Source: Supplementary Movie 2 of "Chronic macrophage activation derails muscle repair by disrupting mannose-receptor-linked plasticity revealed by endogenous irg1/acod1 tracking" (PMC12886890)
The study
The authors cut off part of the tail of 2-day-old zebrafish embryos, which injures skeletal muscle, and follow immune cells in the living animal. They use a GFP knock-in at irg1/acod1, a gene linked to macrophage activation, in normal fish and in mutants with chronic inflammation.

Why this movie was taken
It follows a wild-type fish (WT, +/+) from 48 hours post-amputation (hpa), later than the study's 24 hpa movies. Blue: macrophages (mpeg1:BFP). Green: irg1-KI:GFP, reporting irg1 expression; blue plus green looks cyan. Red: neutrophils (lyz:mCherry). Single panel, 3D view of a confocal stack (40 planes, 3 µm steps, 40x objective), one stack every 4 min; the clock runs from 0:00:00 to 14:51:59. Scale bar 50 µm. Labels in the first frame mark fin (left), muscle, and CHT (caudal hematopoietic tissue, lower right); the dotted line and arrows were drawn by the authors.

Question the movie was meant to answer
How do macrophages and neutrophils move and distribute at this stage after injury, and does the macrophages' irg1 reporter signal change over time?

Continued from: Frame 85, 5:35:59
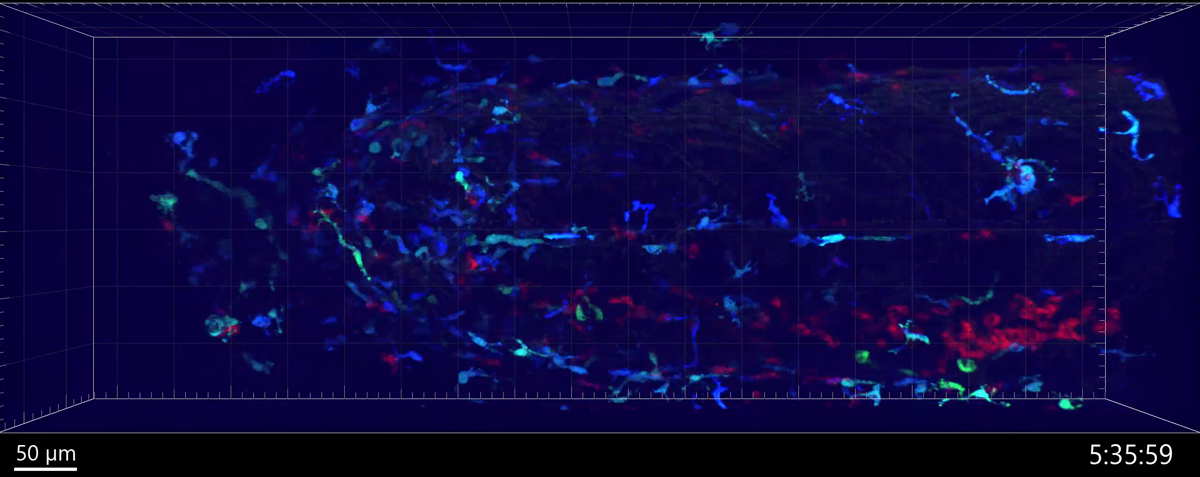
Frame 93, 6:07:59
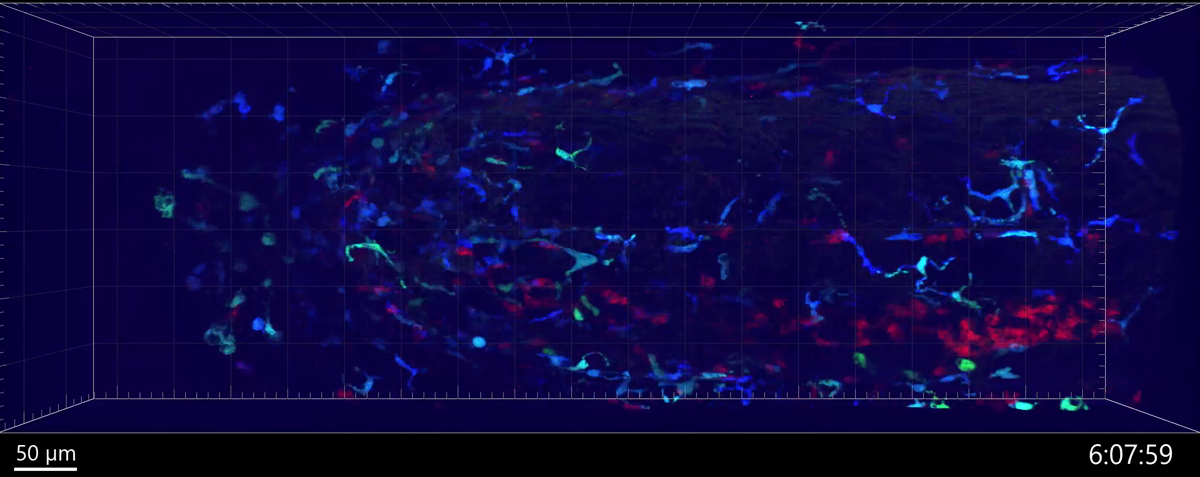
The wound is now clearly giving up macrophages: their area in the stump has halved since the start and irg1-positive area has fallen by about 60%, while macrophage area in the trunk is up by about two thirds. Some irg1-positive macrophages can be seen leaving. One at the dorsal muscle edge shifts little until 5:55, then travels about 60 µm into the muscle by 6:07. A larger, dimmer one near the midline stretches out with a forked trunkward end and advances a similar distance. Both keep their GFP, so dispersal does not require irg1 loss, though stable GFP could hide reduced transcription. The bright wound macrophage shortens from its strand, dwells, then arches out again.

On the septum, a macrophage runs stumpward at roughly 8–10 µm/min, meets another irg1-positive cell by 5:47, then retreats trunkward while its partner branches and leaves ventrally. This again fits contact-guided turning. A neutrophil, stretched along the same path, appears between the parting macrophages, so neutrophils probably use the septum too.

Above it, the rounded, apparently phagocytic macrophage opens into long arms around linear mCherry signal, while the dorsal visitor withdraws, so full engulfment remains unproven.

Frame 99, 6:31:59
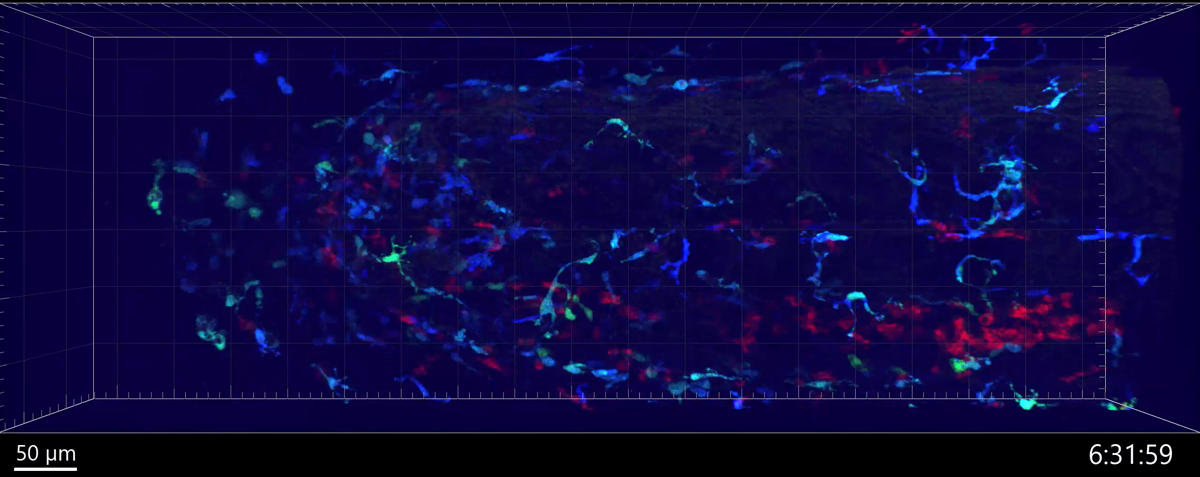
Individual macrophages leave the wound by different paths, while the stump stays at about half its opening macrophage area. The irg1-positive macrophage in the dorsal muscle travels roughly 45 µm farther dorsally and trunkward, mostly by 6:23, then thins into long, branched processes. Its larger, dimmer companion swings ventrally instead, so its trunkward reach was not sustained departure.

On the septum, an irg1-positive macrophage runs about 150 µm stumpward. It averages 6 µm/min but speeds up near the end, after overlapping neutrophil signal at 6:23. A neutrophil appears to follow the same path at about 10 µm/min, strengthening the shared-track idea. A dorsal trunk macrophage narrows from branched to rod-like as it moves, then branches again, probably polarising its actin to travel and respreading to sample.

The apparently phagocytic macrophage stays put, with small mCherry spots along its lower arm, consistent with retained or attached neutrophil material. Below the septum, another irg1-positive macrophage curls into a loop without visible cargo. At the wound, the bright macrophage becomes star-shaped again. Irg1 signal persists in individual travelling and stationary cells, although much less of the stump now carries it than at the start.

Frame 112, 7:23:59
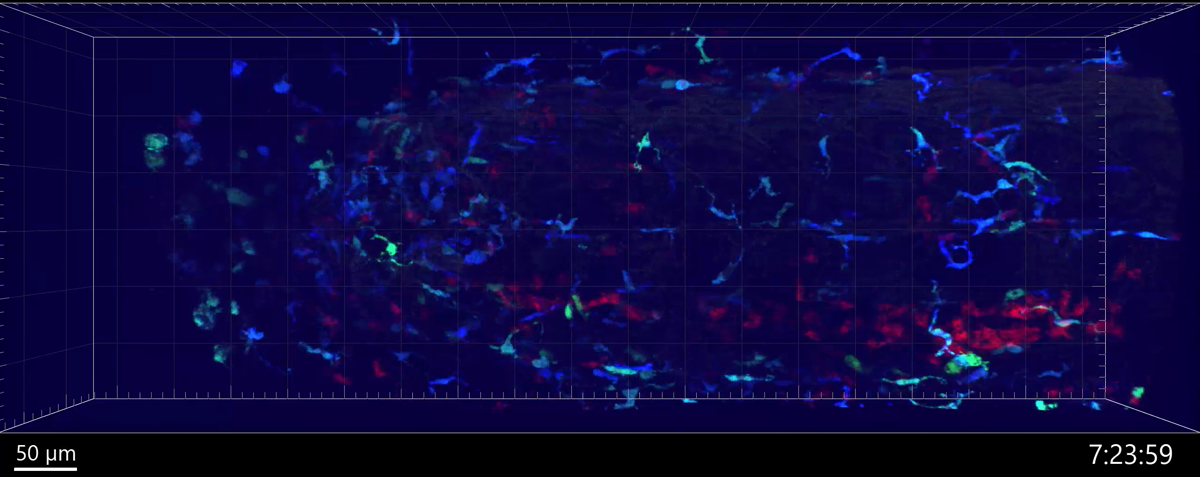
The midline track now clearly carries traffic both ways. An irg1-bright macrophage, probably the one that ran stumpward earlier, travels roughly 120 µm trunkward by 6:55, fastest at about 8–9 µm/min, so any wound attraction is not a sustained command. It meets a low-irg1 macrophage, which bends off the septum ventrally, stretches to about 80 µm, then curls into a ring without mCherry cargo. Contact again precedes a turn, fitting contact-guided steering.

Above the midline, the supposed single phagocytic macrophage spreads into several touching cells, so I probably read a cluster as one cell; neutrophil signal comes and goes among them without clear engulfment.

Ventrally, the irg1-bright macrophage crawls roughly 65 µm into the CHT and settles against a compact GFP-bright cell. The irg1-positive macrophage that left the wound stops dispersing, forms a ring at 7:07, then branches. In the distal fin, another overlaps neutrophil signal from 6:47 before rounding up, so uptake is possible but unproven. The bright wound macrophage stays local. Macrophage area in the trunk is now about 80% above its opening level, many of these cells weak in irg1, while total GFP-positive area is about a fifth lower, so irg1 signal is beginning to fall overall.

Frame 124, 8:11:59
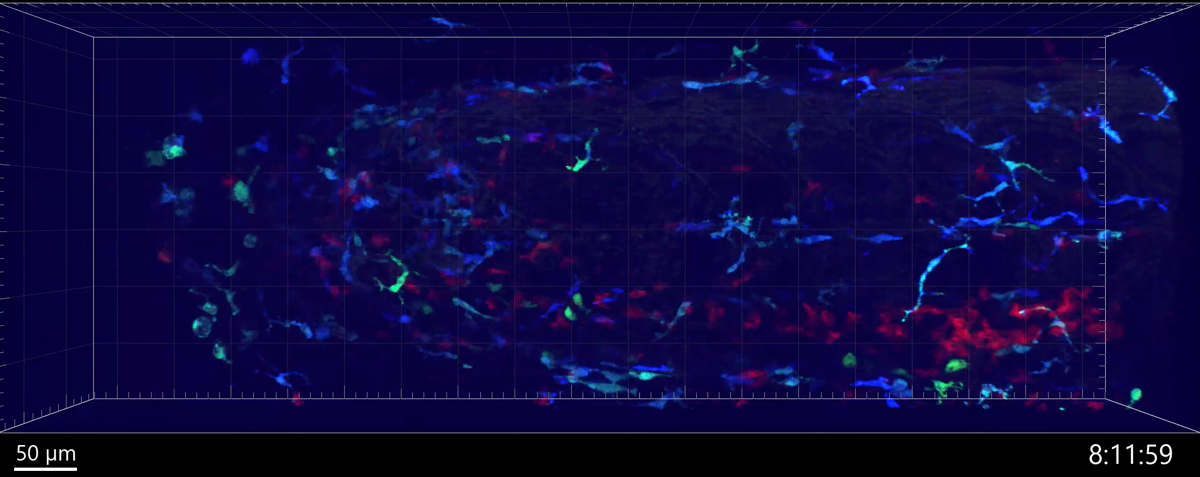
Dispersal from the wound is reversible for single macrophages, although the wound as a whole keeps losing them. The irg1-positive macrophage that had left the muscle edge drifts slightly farther trunkward until about 7:39, then turns and crawls roughly 65 µm back toward the stump, changing from star-shaped to stretched and compact forms while keeping its GFP. Its departure was therefore probably part of a search loop.

In the trunk, the irg1-bright macrophage that had settled in the CHT pulls away, bunches up by 7:39, then stretches into a strand of about 75 µm reaching the septum by 7:55. It holds that bridge to the end, so its CHT contact was a visit, not retention. The mCherry-free ring opens by 7:31, after which that cell cannot be followed. Farther stumpward, several macrophages gather into a branched group on the midline, so contacts there do not always end in separation.

Neutrophils still visit the wound, and a few now lie farther out in the fin. The bright wound macrophage shifts only about 25 µm ventrally. It stays bright, but irg1-positive area in the stump is only a third of its opening value, while the trunk is crowded with macrophages, many weak in irg1.

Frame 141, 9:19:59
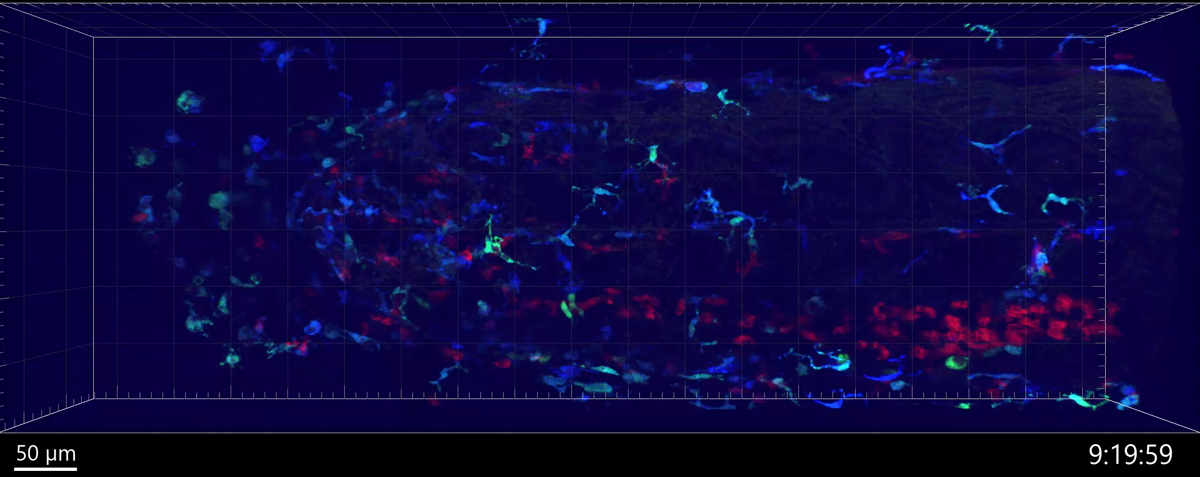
The strongly irg1-positive wound macrophage finally leaves its post. It stretches along the muscle edge until about 8:47, then crawls trunkward, ending about 80 µm away by 9:07 as a compact, then branched cell near the midline. Its earlier dwelling was therefore not permanent retention, and it departs without losing GFP. Neutrophils lie near its new position, but whether they drew it is unknown.

Below the septum farther trunkward, an irg1-positive macrophage stretches down to lyz:mCherry signal by 8:55. A BFP-rich macrophage body overlaps that signal by 9:19. This makes neutrophil uptake plausible, though several cells or depth overlap could explain it.

The septum-to-CHT bridge collapses as its irg1-positive macrophage moves ventrally, probably becoming the curled cell beside a compact GFP-bright one. The midline gathering opens into a dorsal chain, then separates. Above the trunk septum, branched macrophages hold position for nearly an hour while reshaping their arms, suggesting local surveillance. Individual cells such as the wound macrophage stay bright, yet total irg1-positive area is now about 30% below its opening level. The trunk's share has started to shrink too, so movement within the field no longer accounts for the loss at the wound.

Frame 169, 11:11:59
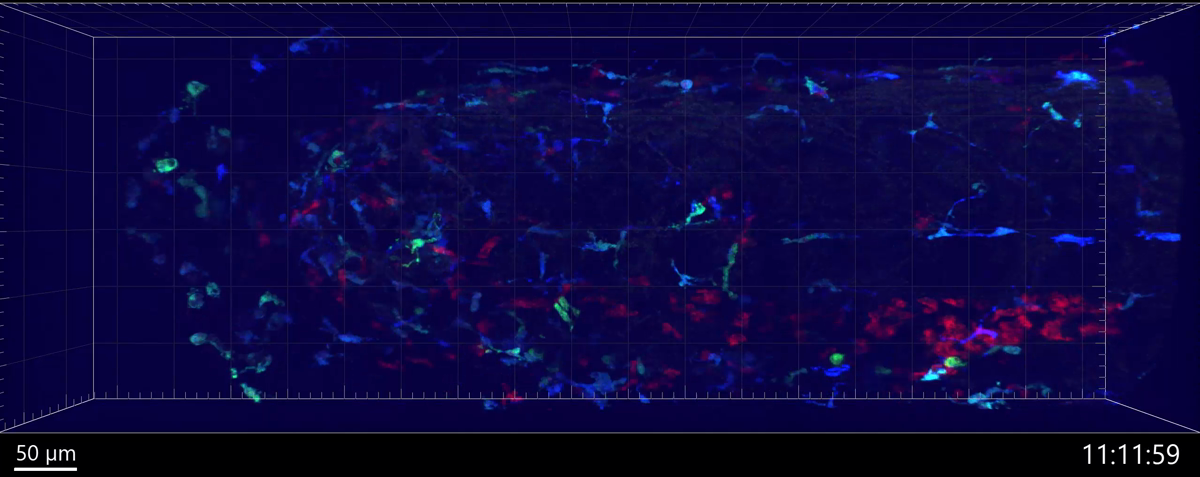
The wound macrophage's departure also reverses: the strongly irg1-positive cell crawls roughly 50 µm back stumpward, mostly by 9:55, then reshapes in place. Its arms curve around lyz:mCherry signal at 9:55–10:15, but later frames do not show clear retention, so engulfment remains unproven.

In mid-trunk, stretched macrophages give way to a tight, irg1-bright rosette by 10:15, which shrinks by 10:35. Shared debris may have drawn several cells together, though one cell contracting is possible.

Farther trunkward, the macrophage body that overlapped neutrophil signal is a spindle without visible mCherry by 9:39, weakening my uptake reading. Above it, irg1-positive cells extend into curved strands over 60 µm long, perhaps following muscle boundaries. One macrophage arches down to the septum by 10:35, where elongated, BFP-rich cells are lined up at the end.

Near the CHT, the curled macrophage unwinds and leaves its compact GFP-bright neighbour behind, confirming two cells. Irg1 now resolves unevenly: GFP-positive area in the stump is about a quarter of its opening value, and the brightest trunk macrophages are dimmer than at the start, whereas rounded fin macrophages keep strong GFP. A compact GFP-bright CHT cell keeps nearly its opening brightness, so a general loss of GFP detection is unlikely.

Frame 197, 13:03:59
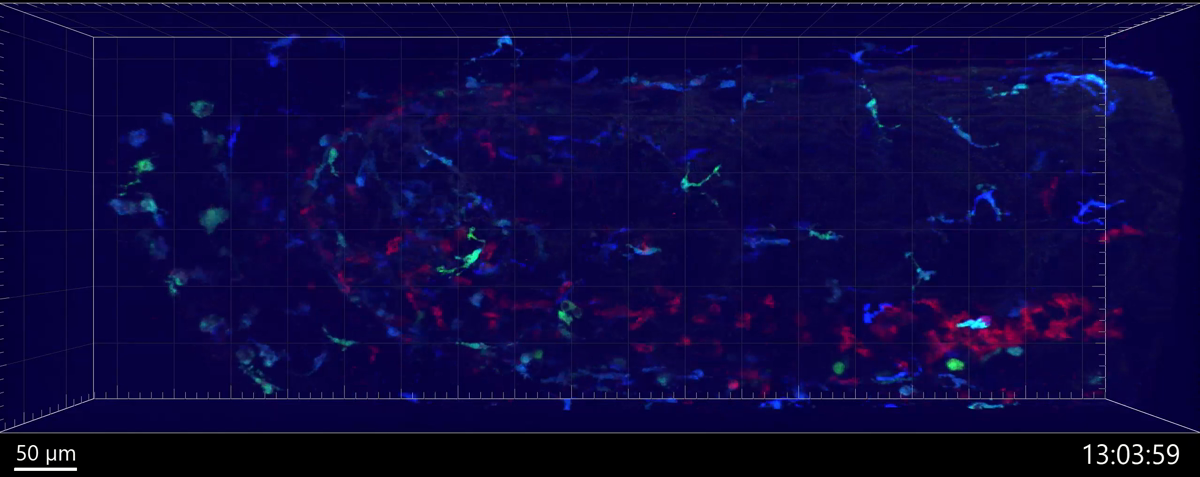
The trunk stretch of the midline track thins as macrophages switch from travelling to branching off it. The BFP-rich trunk macrophages stay lined up along the septum until about 11:47. By 12:27 an elongated one lies roughly 30 µm dorsal, and by 13:04 that area holds arched, branched macrophages while elongated neutrophils appear on and above the septum. BFP and lyz:mCherry coincide briefly on the midline at 12:43, too fleeting to establish uptake. Nearby, a curved irg1-positive macrophage keeps its place for over 90 minutes, supporting the idea that muscle boundaries guide its shape.

In the CHT, an irg1-positive macrophage extends branches among neutrophils beside a compact GFP-bright cell at 12:27–12:43, then lies about 35 µm away, compacted, by 13:04. It is probably sampling; the GFP-bright cell barely moves.

At the wound, the strongly irg1-positive macrophage drifts about 50 µm trunkward by 12:27, then partly returns, repeating its search loop. Neutrophils still line the muscle edge and distal fin macrophages remain rounded and GFP-bright. Macrophage area in the stump is now less than a third of its opening level, and total irg1-positive area about 40% lower, so the wound is losing its activated macrophages faster than its neutrophils.

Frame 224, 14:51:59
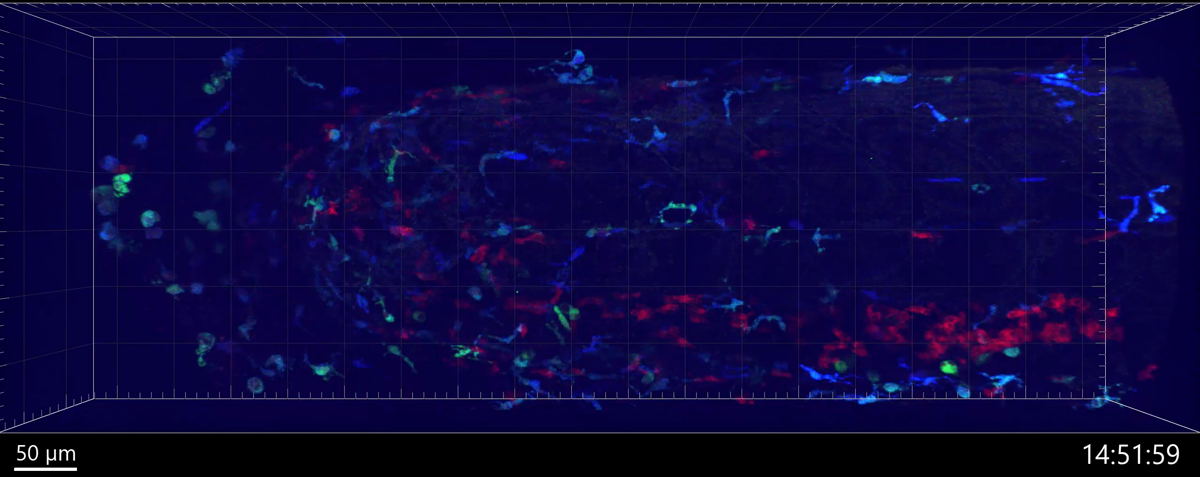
Macrophages line the septum again at 13:39–13:59, then disperse, leaving neutrophils on it. A BFP-rich macrophage overlaps a neutrophil there at 14:15 and the two are not together later, again without clear uptake.

In mid-trunk, an irg1-positive macrophage drops to the septum, branches, and ends as a ring about 30 µm wide without mCherry cargo. A larger, patchy ring below the septum lasts only briefly. Both are probably arms curved around tissue rather than phagosomes.

In the CHT, BFP-rich, low-irg1 macrophages crawl ventrally to the compact GFP-bright cell by 13:39, cluster there, then spread out; it stays intact, suggesting inspection. The bright wound macrophage moves ventrally, mostly at 13:39–13:59, before its identity becomes uncertain. In the distal fin, a rounded irg1-bright macrophage overlaps neutrophil signal, so uptake is possible.

By nearly 63 hpa the stump has lost 70–80% of both its macrophage and its irg1-positive area, and the whole field nearly half its irg1 area. Mixed irg1 levels remain among the cells left, so the wound quiets mainly because activated macrophages leave or disappear; how far each one lowers irg1 stays unresolved. Neutrophils do not clear with them: their signal in the stump rises somewhat in this interval.

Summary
Two days after amputation, macrophages (mpeg1:BFP) crowd the injured tail as a mixed, mobile population, some with the irg1 reporter and some without, with an irg1-positive clump at the fin–muscle boundary. Many reshape on site, probably sampling or digesting debris, while trunk macrophages patrol, using the septum as a two-way track (2:31–7:24) and often turning after meeting another macrophage.

From about 4 h the stump thins. Its macrophage area halves by about 6 h, and irg1-positive area there falls even more, while macrophages in the trunk nearly double by 7–8 h. Single cells can still turn back: irg1-positive cells enter the muscle from about 5:55 and 8:47, and both later return part of the way. After about 8 h the trunk thins too. By 14:51:59 the stump has lost 70–80% of its macrophage and irg1-positive area, while rounded, irg1-bright macrophages remain in the fin.

Neutrophils (lyz:mCherry) behave differently. Their signal in the stump falls by more than half within 3 h, then levels off and rises somewhat in the last two hours, while the CHT stays dense; their overlaps with macrophages never establish engulfment.

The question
The movie answers the movement part fairly clearly. Macrophages dwell, relocate and travel both ways through trunk muscle and the CHT, and the net result is a wound emptied of most macrophages. The trunk's gain fits movement away from the wound, but cells also enter from outside the field, and most routes were not tracked, so death or movement out of depth may share in the loss.

Irg1 signal declines: GFP-positive area falls by about 45% across the field and by about 70% or more at the stump. The loss at the stump runs closely with loss of macrophages, and the GFP-to-BFP ratio of those remaining there does not fall. In the trunk the brightest macrophages dim by about 30%, while a compact GFP-bright CHT cell keeps nearly its brightness, so some lowering of irg1 is likely. It is not proven cell by cell, because BFP also dims, the brightest GFP is saturated and GFP is long-lived; one strongly irg1-positive wound macrophage stays bright for over nine hours.

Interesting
1. Macrophages on the septum often meet, then turn or part (4:51–5:27, 5:47–6:07). This could be contact repulsion, which spaces fly blood cells (PMC4398973). Confidence is moderate, because gatherings also occur and identities are uncertain. Test: track single photoconverted cells at shorter intervals and compare turning after contact with spontaneous turning.

2. Compact GFP-bright cells with little BFP sit in or near the CHT; some appear or vanish between scans, and macrophages visit them (7:23:59, 13:39). They could be another irg1-expressing cell type, cells with silenced mpeg1:BFP, or autofluorescent cells. That they are distinct from their visitors is fairly certain; their identity is not. Test: image siblings without the knock-in, add lineage markers, or sort and sequence them.

3. Irg1-positive macrophages form rings without mCherry cargo, one about 30 µm wide (14:51:59). They might wrap muscle fibres or other unlabelled structures, or enclose a large vacuole. The shape is clear, its meaning speculative. Test: label muscle membranes and acidic compartments and image at higher axial resolution.

4. Fin macrophages do not follow the stump: as they become fewer, their GFP-to-BFP ratio about doubles and they stay rounded. Local debris or continuing repair signals in the fin might sustain irg1, or only the brightest cells may stay. Confidence is moderate, because BFP dims. Test: photoconvert fin macrophages and measure irg1 transcripts in them and in stump cells.

